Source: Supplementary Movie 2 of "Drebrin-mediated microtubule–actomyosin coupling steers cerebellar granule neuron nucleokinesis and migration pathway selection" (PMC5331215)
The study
The authors culture cerebellar granule neurons (CGNs) from postnatal day 7 mice with cerebellar glia, on which the neurons migrate, and use high-resolution live microscopy to study how the plasma membrane, actin, microtubules and the linker protein drebrin are arranged in them.

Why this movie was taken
It is part of the introduction of lattice light-sheet microscopy to this culture system; no perturbation is described. One CGN expresses GPI-pHluorin (green), which labels the outer surface of the plasma membrane; a cultured cerebellar glial cell expresses GPI-pH Tomato (red), also a GPI-anchored label. A single XZ slice (a side-on section through the depth of the sample) from the volume in Supplementary Movie 1 is shown throughout, after deconvolution. Stacks were taken every 17 s. No clock or scale bar is visible in the frames supplied; the thin orange lines are not explained in the paper.

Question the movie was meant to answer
What can be seen of the membranes of the neuron and the glial cell where they meet, in side-on section and over time?

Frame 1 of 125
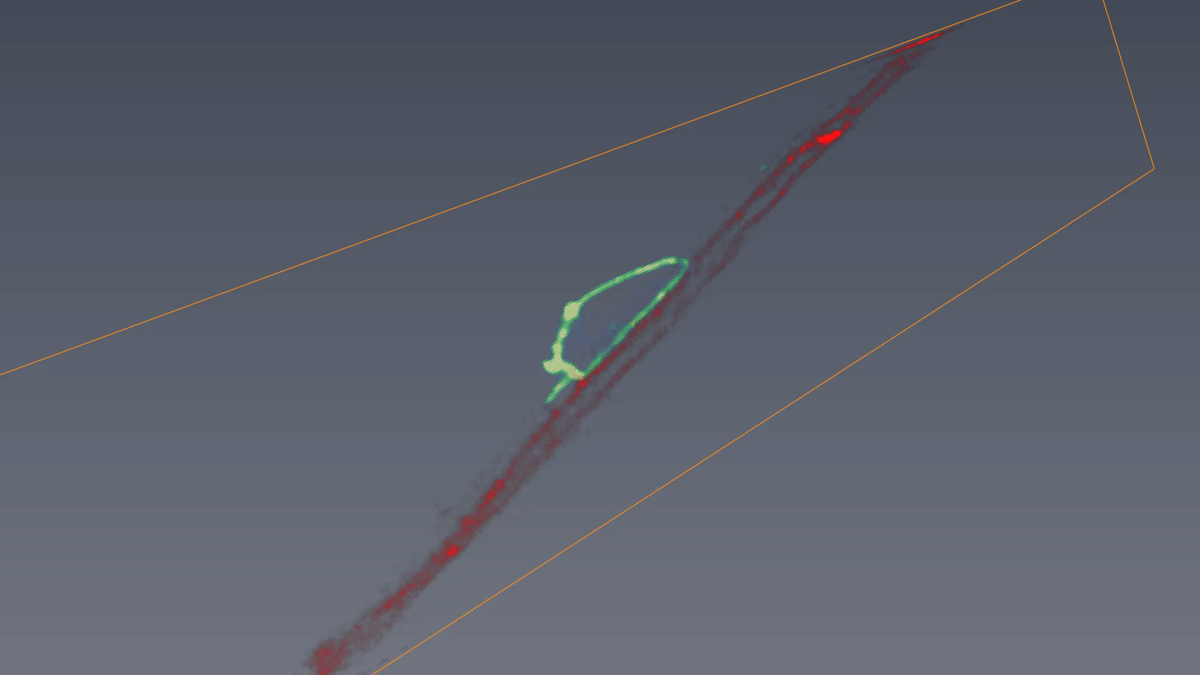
A cerebellar granule neuron is resting on a glial cell that serves as its migration substrate. Granule neurons are known to migrate on glia by extending a leading process, adhering, and drawing the soma forward in steps, with actomyosin supplying force and adhesions being made and released underneath (PMC4289176). Here only the membranes are labelled: GPI-pHluorin sits on the outer leaflet of the neuron and dims in acidic compartments, so it mainly reports surface membrane, while GPI-pH Tomato marks the glial cell. The side-on section tests how closely the two surfaces fit and whether that contact changes as the neuron remodels.

At this moment the neuron is attached along one whole side. Its membrane forms a closed outline around a nearly unlabelled interior, domed on the free side and flattened where it follows the glia. The glial cell is so thin that its two faces appear as near-parallel lines, and the neuron lies against the nearer one with no clear gap, although light microscopy cannot show molecular contact. The soma tapers to a wedge at one end; at the blunter end GPI-pHluorin is concentrated in knobs, and a short thin extension runs out close to the glia.

In the 3D rendering of the same cell pair (Supplementary Movie 1) the spindle-shaped soma overhangs the glial sheet at both of its tips, whereas in this slice the glia runs far beyond the neuron both ways. The slice therefore almost certainly crosses the short axis of the soma, making the wedge and blunt end its two flanks rather than its front and rear. The rendering shows ridges and filopodia on the blunt flank, so the knobs are probably folds cut across and the extension part of a filopodium.

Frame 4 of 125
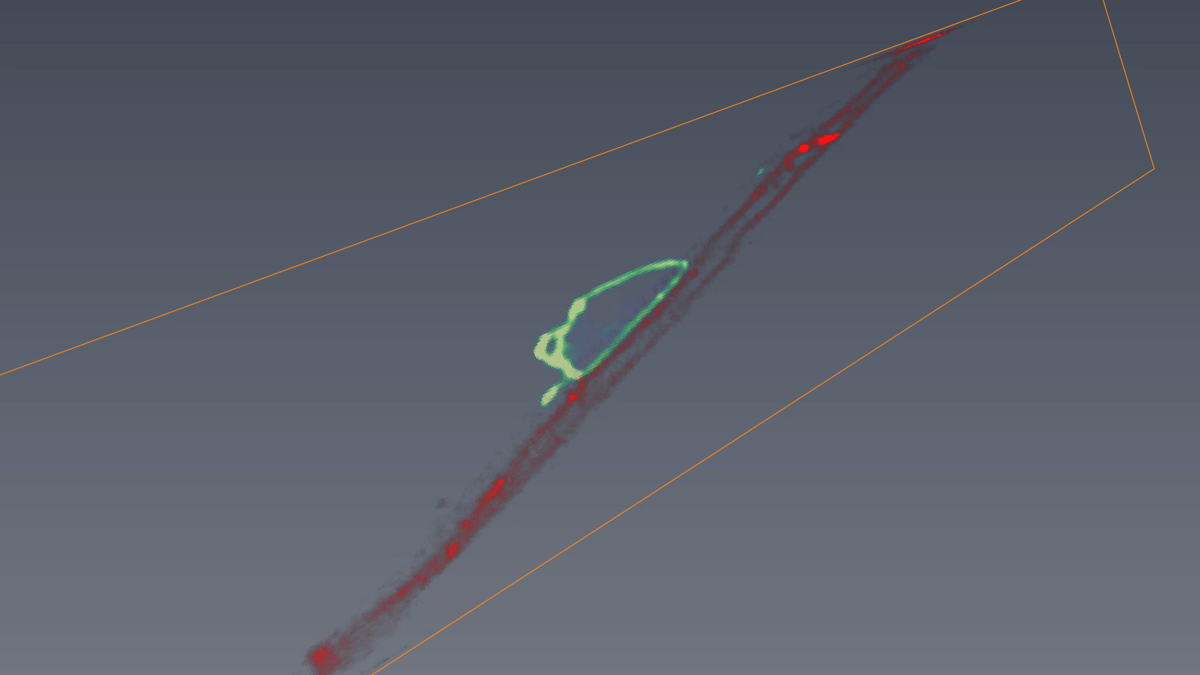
The neuron is remodelling its blunt flank while its attachment to the glia stays put. Within about 17 s, one stack interval, one of the knobs of surface membrane there has opened into a loop around a small unlabelled centre, bulging away from the soma, and the short extension beside the glia has become thicker toward its tip. Change this fast and this local fits actin-driven ruffling or protrusion, though actin is not labelled here. GPI-pHluorin still lines the soma between the loop and the cell interior, so the loop is more likely a folded ruffle or a hollow process cut across than a simple bleb opening into the cytoplasm. The 3D rendering supports this, with a paddle-shaped lobe and a filopodium now standing out from what appears to be the same flank.

The wedge and the flattened contact side have barely moved. The glial cell keeps its thin profile under the neuron. Its GPI-pH Tomato gains a second bright patch well away from the contact, and a small spot brightens just beneath the neuron's extension; a single coincidence does not show that the neuron caused it.

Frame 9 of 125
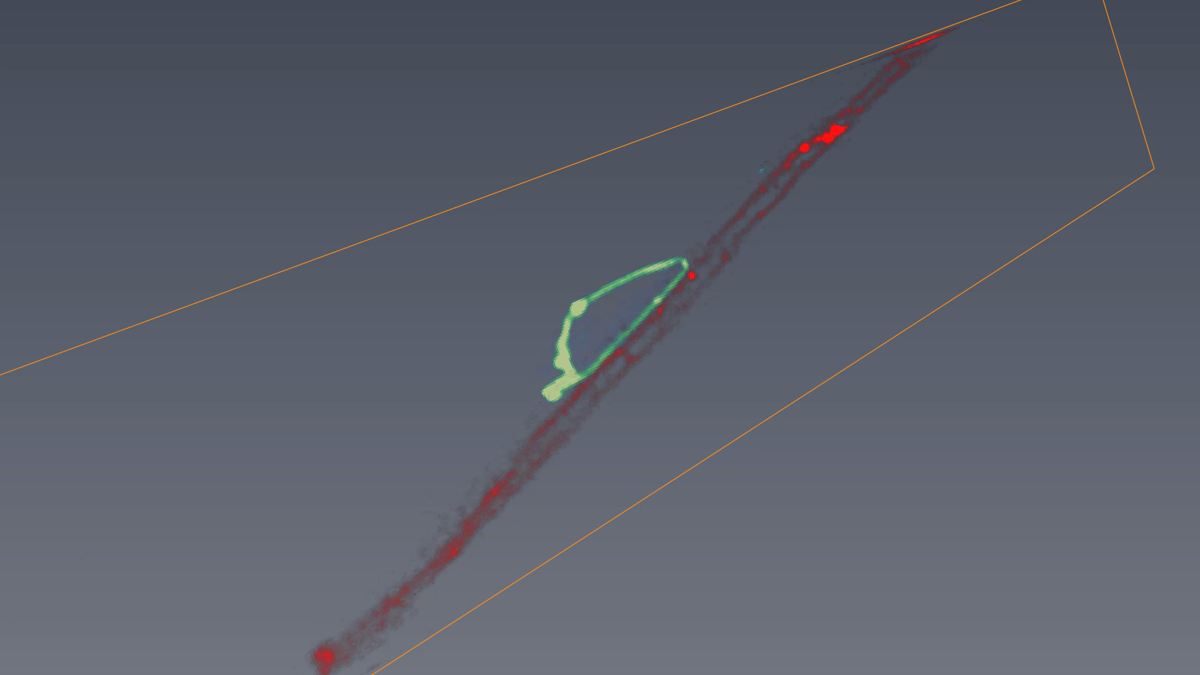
The neuron has taken down the loop at its blunt flank and now has a sturdier protrusion beside the glia. Over about 17 s, the loop disappears, leaving a thickened stretch of membrane along that flank, while the thin extension becomes a stout, club-tipped stub joined broadly to the base. The ruffle may have folded back or flowed into the stub, but it could also have swung out of this slice. The loop was visible in only one stack, so it lasted less than about half a minute here; blebs in other cells usually take 1-2 min to retract (PMC4632591), which favours a ruffle if it did not simply leave the slice. The upper knob persists, so not every fold here turns over equally fast.

The soma's wedge tip and contact side hold their positions, which suggests that the adhesion is stable while the free edge explores. In the glial cell, a bright GPI-pH Tomato spot appears beside the wedge tip, possibly a vesicle or membrane fold; one spot does not show a response to the neuron.

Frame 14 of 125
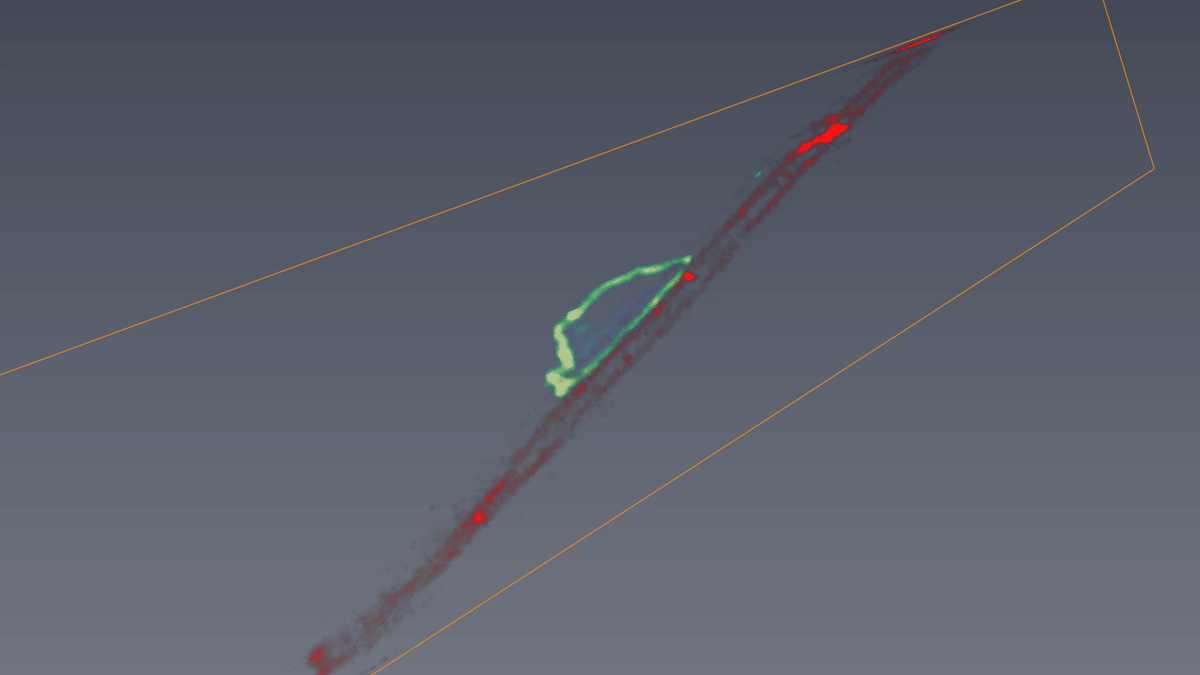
The neuron is reshaping the protrusion at its blunt flank while the soma stays attached. In about 17 s, the club-tipped stub shortens in this slice into a squat, two-lobed mass against the base. The 3D rendering of the same moment shows a long filopodium still reaching over the glia from what appears to be this flank, so the protrusion may have shifted sideways out of the slice rather than been pulled in. Above it, the upper knob flattens into the surface and the end wall bows slightly outward, probably because folded membrane is being redistributed as the actin cortex, not labelled here, remodels.

At the wedge, the free and contact membranes no longer meet in this slice. The neuron may continue into a process there: the rendering shows a long filopodium leaving what appears to be this flank, although weak signal could leave the same gap. Faint GPI-pHluorin inside the soma could be internalised membrane or a fold grazed by the section.

The contact side still follows the glia without a visible gap. The GPI-pH Tomato spot beside the wedge persists and looks slightly larger, suggesting a structure that outlasts a single stack, though its role is unknown.

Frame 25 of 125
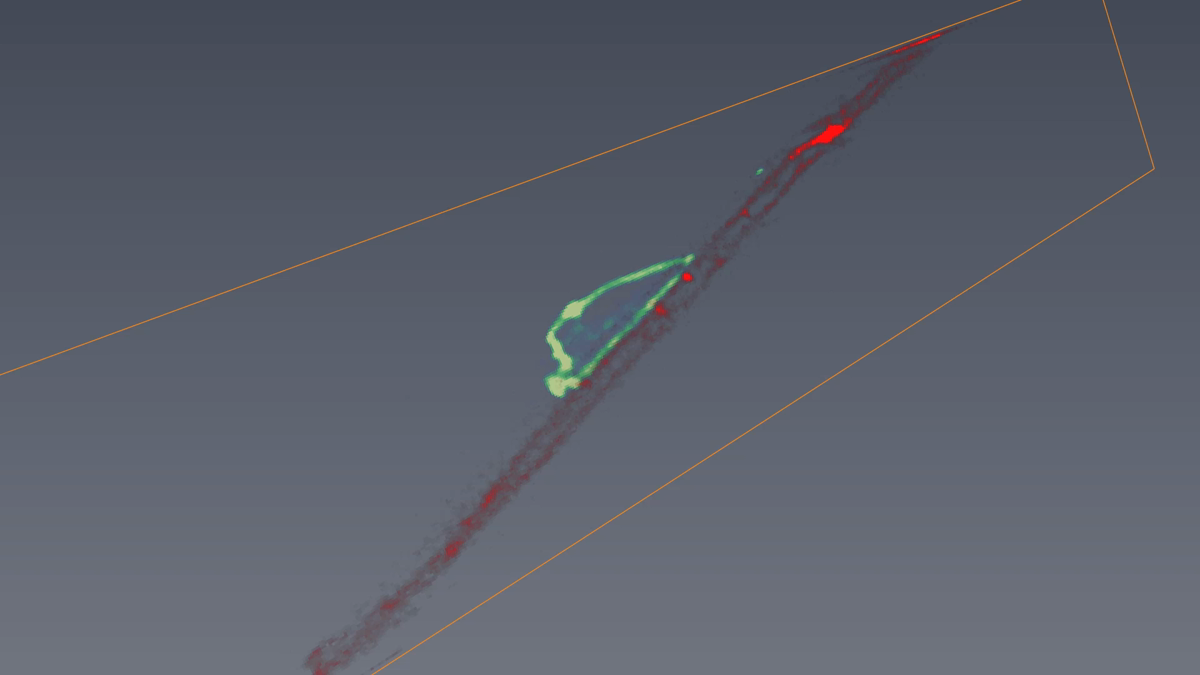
The neuron is redistributing surface membrane over its free side while holding its grip on the glia. Over about half a minute the dome flattens into a straighter slope toward the wedge, and the upper knob thickens, so my earlier suggestion that it was being smoothed away does not hold. Membrane slackened by the flattening may be gathering there as a fold, though a moving ridge crossing this slice would look the same. The stub beside the glia briefly merges with the end wall, then rounds into a compact knob without re-extending, which is local reshaping rather than spreading along the glia.

The opening at the wedge persists, making momentary signal loss less likely and continuation into a process somewhat more plausible. Faint internal GPI-pHluorin also persists, still compatible with internalised membrane or a grazed fold.

The contact side stays closely apposed. In the glial cell, the spot beside the wedge remains and another becomes more distinct beneath the neuron, but spots far from the contact also change, so a contact-induced response is not shown.

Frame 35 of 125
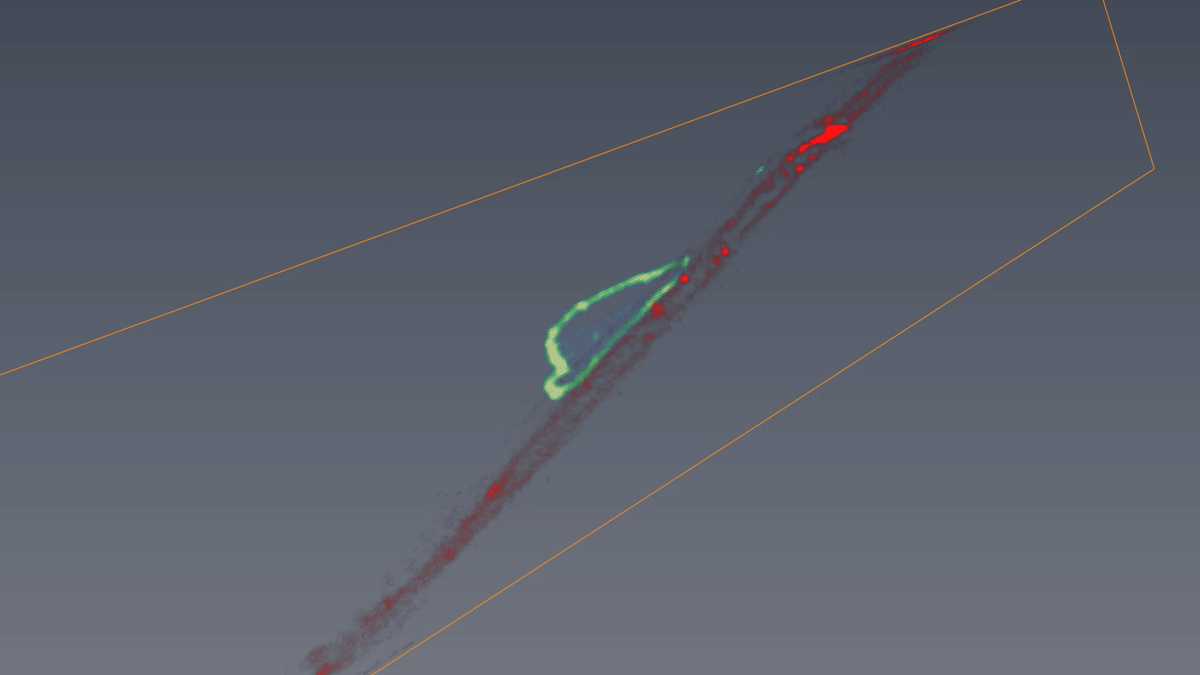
The neuron is flattening one fold and reshaping another at its blunt flank while the soma stays anchored. Over about half a minute, the upper knob thins to a slight thickening of the free membrane, so the fold was temporary; its membrane may have spread along the surface or moved out of this slice. The knob beside the glia becomes a short foot, with a narrow unlabelled gap between the end wall and contact membrane reaching toward it. It could therefore be a small cytoplasm-filled protrusion rather than a solid pile of folds, probably shaped by cortical actin, which is unlabelled.

The contact side keeps its line along the glia, and neither flank spreads. Internal GPI-pHluorin patches rearrange, slightly favouring mobile internalised membrane over a fixed fold. In the glial cell, the spots beside and under the neuron persist, while a new one appears just beyond the wedge and then shrinks, perhaps a vesicle crossing the section. Similar spots arise farther away, so contact need not be the cause.

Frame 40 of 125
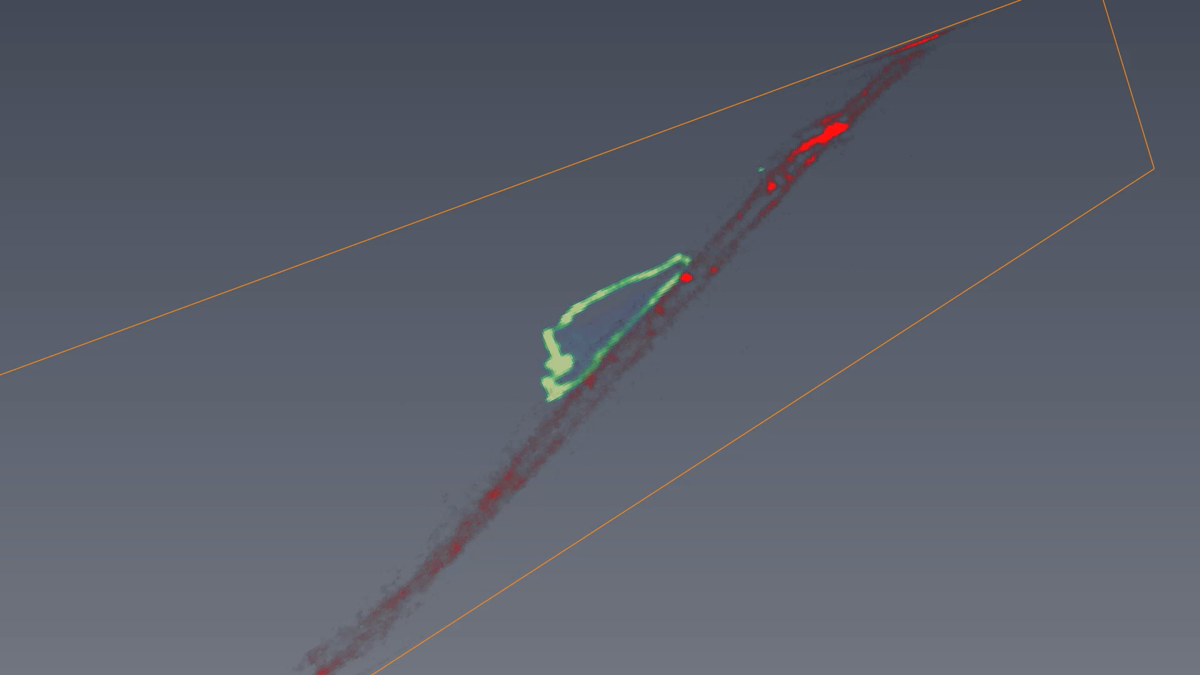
The neuron is gathering surface membrane again at its blunt end while keeping its grip on the glia. The GPI-pHluorin-lined end wall swells just above the foot into a dense knob that bulges into the soma as well as outward. This probably marks an infolding or crumpling of the surface, as local cortical contraction could produce, although a ridge passing obliquely through the slice would look similar. Above it, the corner with the free membrane sharpens beside a slight dip. The foot acquires a small raised lip but barely lengthens and keeps its narrow unlabelled gap, so this is still reshaping rather than advance.

The contact side keeps its line, and the wedge stays open, its free membrane now brighter and hooked toward the glia. The internal patches fade, consistent with mobile or acidifying endocytic membrane, or with movement out of the section. In the glial cell, the spot beside the wedge grows brighter while the one beneath the neuron dims; a distant spot also appears, so the changes are not specific to the contact.

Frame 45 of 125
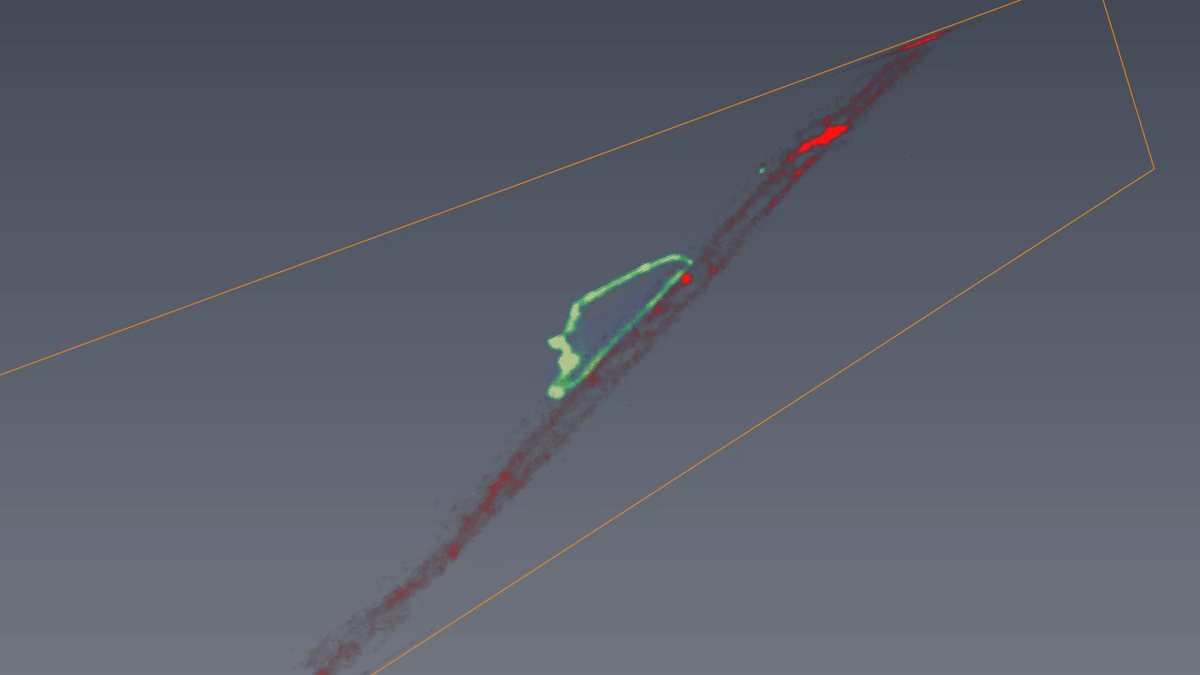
The neuron is drawing in its blunt flank above the fold while the foot and contact side keep their grip on the glia. The dip beside the upper corner deepens into a step: the free membrane now turns down to a new shoulder closer to the soma centre, leaving the former corner as a short ledge of GPI-pHluorin-rich membrane. The dense fold below also shifts inward, and the foot loses its lip and rounds up. Local cortical contraction probably pulls this wall in, although a ridge sliding through the section could do the same. The retraction is complete within about 17 s, fast enough for either.

At the wedge, the hooked free membrane curves closer to the contact membrane and narrows the opening without clear advance, so this is still local reshaping. The contact side stays closely apposed and looks straighter. In the glial cell, the spot beside the wedge persists while the distant one disappears, again showing turnover away from the contact.

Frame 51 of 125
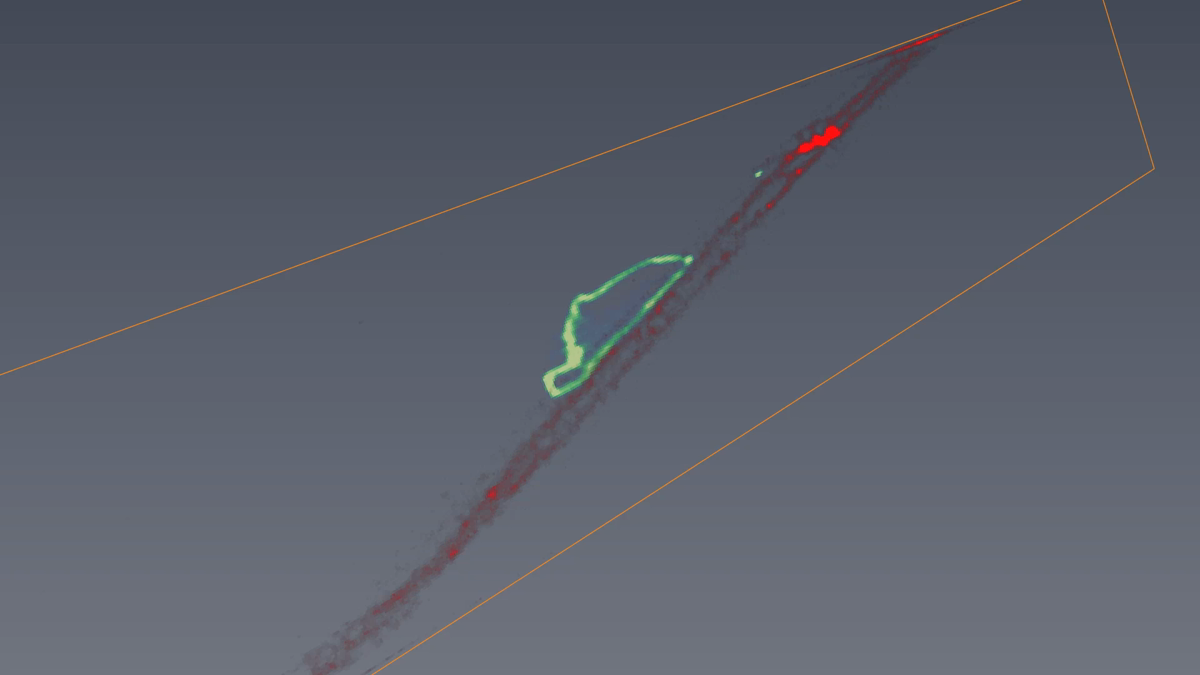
The neuron is smoothing out the folded wall at its blunt flank while the foot beside the glia swells open. The ledge left by the earlier step disappears and the dense fold becomes a thinner, straighter wall, so this crumpling was temporary. At the same time the solid-looking foot opens into a GPI-pHluorin-lined loop around an unlabelled centre, gaining depth away from the glia but little reach along it. Cytoplasm pushed into a small protrusion, fed by membrane from the unfolding wall, could do this. However, the loop is nearly closed off from the soma in this slice, so a ruffle cut across remains possible. All of this happens within about 17 s.

At the wedge, the free and contact membranes now meet. This says little about whether a process continues there, because the 3D rendering of the same moment still shows a filopodium leaving what appears to be this flank. The contact side keeps its close fit. The glial spot beside the wedge has vanished after about two minutes, so it was less permanent than I proposed, or it left the section.

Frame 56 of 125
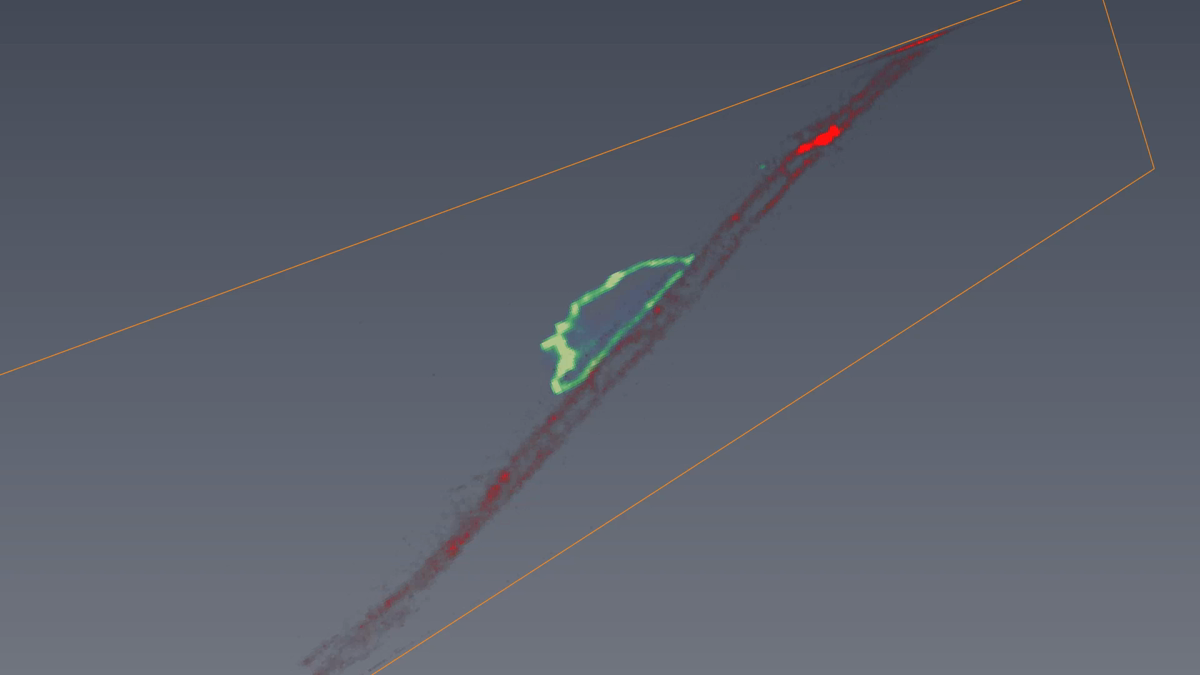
The neuron is refolding its blunt flank, pushing a new protrusion outward while the foot beside the glia shrinks. Within about 17 s, the wall that had just smoothed thickens again and sends out a short spike of GPI-pHluorin-rich membrane away from the soma, with a smaller knob above it. Actin-driven ruffling, supplied with membrane from the collapsing foot, probably explains this, though a ridge entering the slice could look the same. The foot's loop narrows, and its unlabelled centre now opens into the soma, favouring a cytoplasm-filled protrusion over a closed ruffle.

A thickening also appears midway along the free membrane, so folding is not confined to the blunt flank. At the wedge, a small gap separates the two membranes again; the closure I noted was brief and says little about whether a process continues. The contact side stays fitted to the glia, where GPI-pH Tomato hardly changes beneath the neuron, so this burst of folding has no visible counterpart in the glial cell here.

